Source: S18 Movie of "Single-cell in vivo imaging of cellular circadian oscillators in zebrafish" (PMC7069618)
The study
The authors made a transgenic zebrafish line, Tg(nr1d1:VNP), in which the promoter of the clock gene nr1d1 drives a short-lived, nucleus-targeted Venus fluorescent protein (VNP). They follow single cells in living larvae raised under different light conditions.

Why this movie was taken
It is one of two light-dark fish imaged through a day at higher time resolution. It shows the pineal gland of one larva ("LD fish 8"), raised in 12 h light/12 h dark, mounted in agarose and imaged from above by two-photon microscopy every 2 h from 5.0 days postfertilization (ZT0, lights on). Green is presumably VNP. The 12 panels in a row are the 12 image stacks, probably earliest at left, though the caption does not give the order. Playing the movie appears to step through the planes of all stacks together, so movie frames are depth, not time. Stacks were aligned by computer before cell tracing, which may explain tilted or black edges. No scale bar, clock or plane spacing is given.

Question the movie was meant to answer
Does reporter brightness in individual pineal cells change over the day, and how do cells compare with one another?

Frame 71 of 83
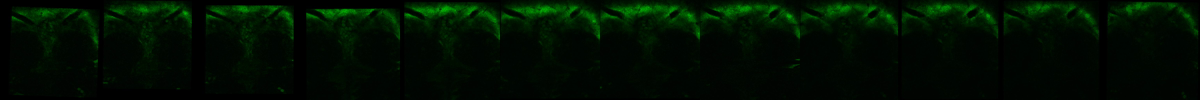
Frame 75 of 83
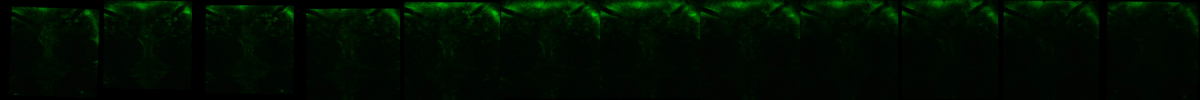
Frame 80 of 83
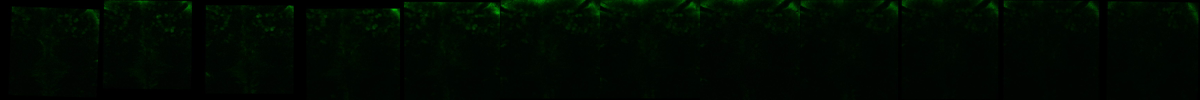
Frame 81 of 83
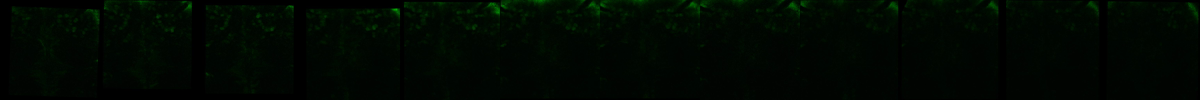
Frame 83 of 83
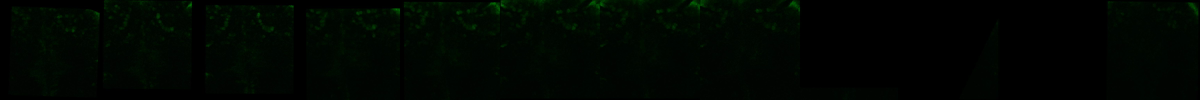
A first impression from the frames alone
Deep brain nuclei stand out most at ZT4 and fade before the pineal does. Seen: compact reporter-positive nuclei line the clefts, clearest at ZT2-ZT6 and already weaker by ZT12, when pineal nuclei are still bright. Inference: these brain cells may have an earlier-phase or narrower nr1d1 promoter rhythm than the pineal, so VNP could reveal tissue-specific phases within one larva. Light loss at depth and offsets between stacks could mimic it, so the identity of the pattern as a phase difference is open.

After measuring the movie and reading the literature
Deep brain nuclei dim early in one fish
In one zebrafish larva, most measured nuclei beneath the pineal gland dim a few hours before pineal cells, but haze at the same depth dims as early and a second larva shows no significant difference, so a separate clock phase is not shown.

The test this idea needs, a constant marker in the same cells, cannot be run, because the movie has one colour. The nearest substitutes conflict, and replication in a second fish did not reach significance.

In the deepest planes, beneath the pineal gland, bright nuclei sit beside the paired clefts. They are real, since their pattern can be matched from stack to stack. In this larva they do dim before pineal cells: 21 of 23 have a fitted peak earlier than the pineal median, about ZT7.5 against ZT10.9 (19 of 23 with another reference stack). By ZT13, 17 of 23 have fallen below 85% of their ZT7-9 level, against 8 of 42 pineal detections. The pooled curve is a plateau over ZT5-9, highest at ZT9, not ZT4. Contrast looks best earlier because the background is darker.

Why they dim is untested. Tissue at the same depth with few or no nuclei dims as early or earlier, and earlier the deeper one looks, from ZT7.4 to ZT4.5. From ZT9 to ZT13 this haze loses about as much as the nuclei. Between ZT5 and ZT7 the deep layer jumps three to four planes while the pineal stays still, and haze loss across that jump grows with depth. In the second larva, 15 of 22 (or 11 of 18) deep nuclei are earlier than the pineal median, which is not significant (P = 0.13 and 0.29), and the fall by ZT13 does not differ; one side even peaks later.

Several measurements go against an optical reading. The ZT9-13 fall occurs without a jump. Haze beside the pineal is early at planes where pineal nuclei are not. The haze may be rhythmic reporter light, and dividing by it overcorrects in both fish. I therefore put optical and positional change at about 55%, and a real earlier phase of these nuclei at about 20%.

The paper says the reporter appears to peak at ZT12 across brain regions, from ZT0 and ZT12 images only, which cannot separate ZT7 from ZT12 (inference). Its two-hourly plots of this fish, Figs 4 and 5i-k, contain pineal cells only. The nearest other paper opened, on adult brain cultures with a different clock reporter, finds all regions peaking within ZT3-5, which favours near-uniform phase. What would be new is a two-hourly comparison of deep nuclei with the pineal in one larva; one fish with these confounds does not establish it.

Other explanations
1. A truly earlier nr1d1 promoter phase in these nuclei, 1-3 h (about 22%). For: 21 of 23 (or 19 of 23) deep nuclei earlier in S18, and a jump-free fade in 17 of 23 (or 14 of 23). Against: S17 not significant; one S17 side is later than the pineal (ZT13.4); same-depth haze as early or earlier.
2. A brain-wide earlier rhythm that includes the haze (about 10%). For: haze and nuclei fall together, and haze is early at planes 46-54. Against: haze phase slides with depth at one position, and S17 haze is ZT8.5-9.2 at all depths.
3. Same phase, larger relative swing in dim cells (about 13%). For: peak/trough about 2.7 deep against 1.7 pineal in S18, 2.4 against 2.0 in S17; the paper shows dimmer pineal cells swing more (Fig 4h-j); some pineal pixels saturate. Against: amplitude alone does not move a peak.
Steady bleaching: not favoured, deep signal rises from ZT1 to ZT9. Noise: rejected, the pattern of nuclei registers across panels.

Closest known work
PMC7069618 (opened): same reporter and fish; states a common ZT12 peak across brain regions from 12-h sampling and measures only pineal cells every 2 h. What would be left as new is a 2-h comparison of deep nuclei with the pineal in one larva, and that is not established here. PMC3899219 (opened in passages): adult cultured brain regions with per3-luciferase all peak at ZT3-5; same question, but another gene, adult tissue, no single cells and no pineal comparison; favours near-uniform phase. PMC546037 and PMC5147766: not opened, abstracts only; live per3-luciferase larvae, and a blocked pineal clock. Seven searches returned no single-cell phase comparison of pineal and deeper larval brain.

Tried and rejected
Fixed-window traces kept too few nuclei (2 deep). One script crashed and one returned nothing; redone in checks. Fixed-box contrast peaks between ZT1 and ZT9 by plane. Haze normalisation is reported but not trusted: it gives ZT14-15 in S18 and ZT19 in S17. S17 left with reference ZT7 was contaminated by a bright edge in one panel (background 47). Pineal peak depends on block and reference: ZT9.2-11.4 in S18. The pooled bootstrap of a check counts nuclei twice; a check replaces it for counts. Skin and forebrain signal in S18 fit from ZT9 to ZT13 in most boxes, later than the deep haze (forebrain plane 60 did not fit).

